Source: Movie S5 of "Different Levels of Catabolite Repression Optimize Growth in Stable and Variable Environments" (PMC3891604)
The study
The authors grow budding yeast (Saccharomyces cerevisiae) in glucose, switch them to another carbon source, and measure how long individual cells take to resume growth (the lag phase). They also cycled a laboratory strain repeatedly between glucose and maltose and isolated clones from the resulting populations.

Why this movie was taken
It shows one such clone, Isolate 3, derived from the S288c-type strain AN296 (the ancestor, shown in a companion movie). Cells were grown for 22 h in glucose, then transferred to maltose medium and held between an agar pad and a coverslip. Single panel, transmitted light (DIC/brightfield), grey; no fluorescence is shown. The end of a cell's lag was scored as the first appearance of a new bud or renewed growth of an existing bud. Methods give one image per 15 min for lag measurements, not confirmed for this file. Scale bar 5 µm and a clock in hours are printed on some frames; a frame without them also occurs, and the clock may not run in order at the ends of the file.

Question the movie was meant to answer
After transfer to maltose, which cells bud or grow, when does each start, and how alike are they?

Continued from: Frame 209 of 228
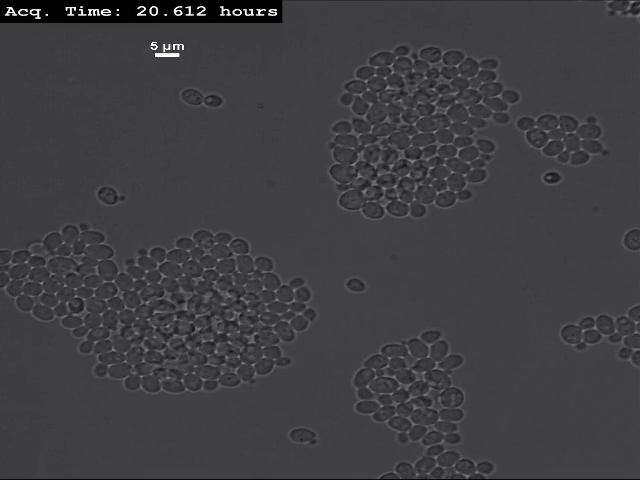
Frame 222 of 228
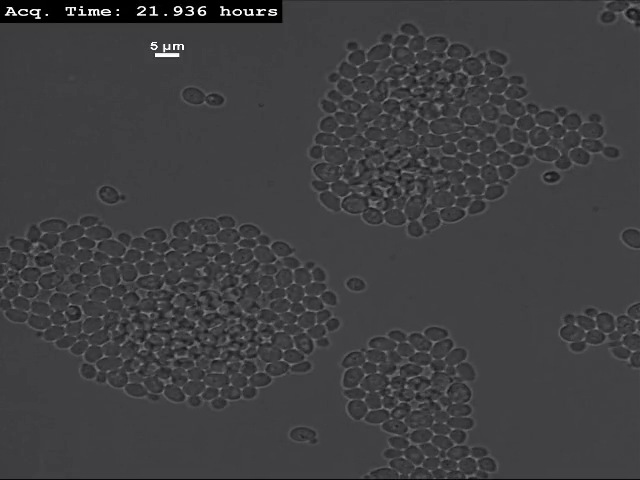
The recovered families are still growing on maltose and are now merging into shared colonies. The upper colony meets the right-hand cluster, the lower family joins the one at the field edge, and new buds ring their margins. One peripheral bud on the right-hand cluster grows from about 1 to 3 µm in 1.3 h, and the cluster's long-stuck terminal bud has at last enlarged slightly, to over 2 µm. The upper colony's footprint expands by about 40%; the first family's expands by about 30% while its crowded, overlapping centre broadens. Division there probably lifts cells into a second layer, so slower spreading need not mean slower growth, although crowded cells may also begin to compete for maltose or oxygen.

Five isolated cells or pairs still have no new or growing bud near 22 h. One of them may be stirring: the larger cell of the uppermost isolated pair has turned pale and smooth and is about 20% larger than at the start, much as the first pair looked before it budded, while its small partner stays dark. The others have not changed comparably, although growing cells have come within about 2 µm of two of them. Nearness to maltose-consuming cells is therefore not enough for quick rescue; whether the rest still can recover remains unknown.

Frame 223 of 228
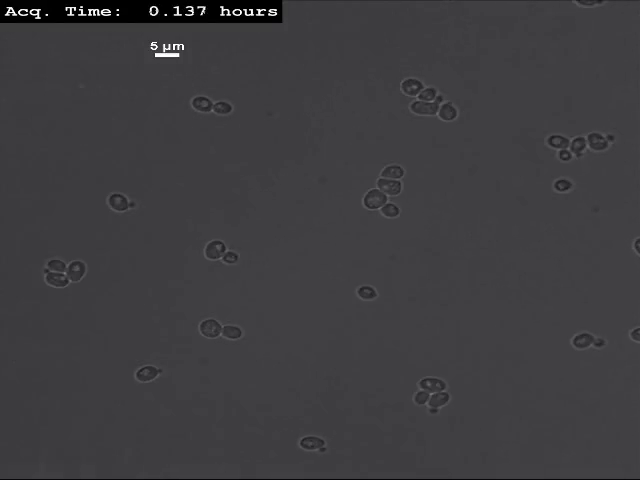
The yeast have not shrunk or died: the clock has returned to 0.137 h, so these are the founders again, shortly after transfer and before any had recovered. Nothing here follows the 21.94 h colonies in time.

Set beside those colonies, the founders show how unequal recovery was. All five groups of three or more attached cells produced growing families, whereas four single cells, with or without a tiny bud, never budded or resumed a bud in almost 22 h, and in one pair only the larger cell had swollen. That may partly be chance, since a group needs only one cell to cross the MAL or respiratory threshold. Shared ancestry or leaked glucose could add to this. Isolation was not fatal, though: a pair far from any large family recovered, as did one tiny-budded single cell after a family reached it. The persistent cells include unbudded, tiny-budded and paired forms, so cell-cycle stage at transfer does not neatly predict failure. In other work too, budding at transfer explained under 4% of the variation in lag (PMC6211830). They kept intact outlines, but whether they remained viable is unknown.

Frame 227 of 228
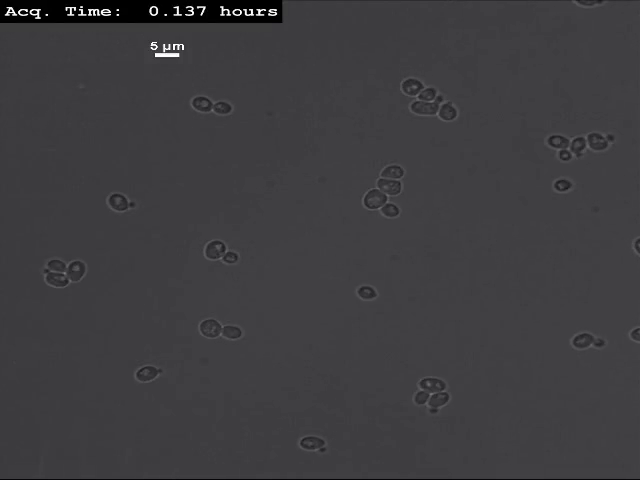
The yeast do not change here: the clock stays at 0.137 h and every cell, bud and vacuole-like pale area is identical throughout, so this is one early moment held still rather than a new measurement of lag. It adds no evidence about growth or arrest.

The held view does show that, soon after transfer, nothing obvious in outline or internal texture separates founders that later restarted from those still paused near 22 h. Small-budded and paired cells are found in both groups. The difference was therefore probably molecular. Leftover permease or maltase is an unlikely cause after 22 h in glucose; in other work, inherited Mal protein explained little of the variation in lag, and the ability to restore respiration mattered more (PMC6211830). Chance during MAL induction could add to it; brightfield reveals none of these. For Isolate 3, the movie's answer is a long, very uneven lag: a first new bud at about 8 h after hours of slow cell enlargement, further restarts until about 19 h, and some cells with no visible regrowth by the end.

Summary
These budding yeast cells, taken from glucose, must import and split maltose, and probably restore respiration, before they can again fund secretion and wall synthesis at a bud. From other work, glucose represses the MAL genes, and maltose permease helps bring in its own inducer, so recovery can behave like a switch. The movie shows growth but not these molecules. No new bud appeared for about 8 h, yet some cells enlarged well before budding: both cells of the first pair gained 20 to 30% in outline area from about 2 h onward, while most isolated cells stayed within about 3%. Slow growth before MAL induction is known from other work (PMC6211830). The pair budded by 8.02 h and again by 9.01 h. An inherited bud in the uppermost cluster enlarged slowly over the same hours and faster after 11 h. The central cluster followed at 10.7 to 11 h, the lower cluster's inherited bud by 12.6 h, two cells of the left-hand trio together at 12.6 h, the right-hand cluster and right-edge pair at about 15 to 16.5 h, and a last single cell at 18 to 19 h. Recovered families doubled in a little over 2 h, later about 3 h by footprint in the crowded colonies. Five isolated cells or pairs made no new bud by 22 h, though one cell of that last pair had swollen.

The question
Largely answered. Cells are far from alike: restarts span about 8 to 19 h, with some cells still paused at 22 h. Frames 32 and 61 show the early enlargement, 90 and 100 the first family and the uppermost inherited bud, 110 and 111 the central cluster, 130 and 134 the uppermost and lower clusters and the trio, 166 to 180 the right-hand cluster and right-edge pair, and 209 and 222 the latest restarts and persistent cells. Parents in clusters are often ambiguous, crowding hides late buds, and frames 131 and 177 are out of focus. The family at the lower edge entered already growing, so its lag cannot be scored; the cell cropped by the right edge had its flanking buds from about 2 h, so they are not an early restart. In the companion movie of the ancestor, only one cluster clearly gained cells in about 22 h; in that of Isolate 1, cells were already budding by 3.6 h and nearly all proliferated. Isolate 3 therefore recovers better than its ancestor but later and less evenly than Isolate 1, from one field each.

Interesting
First, slow enlargement and a paler, smoother texture come before budding. The first pair, the central cluster and the trio's right-hand cell show it hours ahead, the trio's dark cell never does, and the larger cell of the uppermost isolated pair shows it only after 19 h. This may be respiration-fuelled growth before MAL induction, or swelling. Confidence in the enlargement is fairly high because neighbours in the same frames stay constant; the cause is open. A respiratory inhibitor, or a strain without MAL genes, with an ATP sensor would test it.

Second, attached cells can agree or differ: two of the trio budded within the same 20 min while the third stayed small throughout. Inherited state or chance could explain both. The timing is fairly certain, the cause is not; tracking pedigrees from glucose with MAL and mitochondrial reporters would test it.

Third, contact with a growing family had mixed effects: one touched cell resumed its inherited bud about 2 h later, while another pair and the trio's dark cell did not clearly restart, and the right-edge pair recovered without contact. Leaked glucose is therefore neither required nor enough. Viability of the stalled cells is unknown; adding glucose at 22 h with a viability dye would show which are dormant.

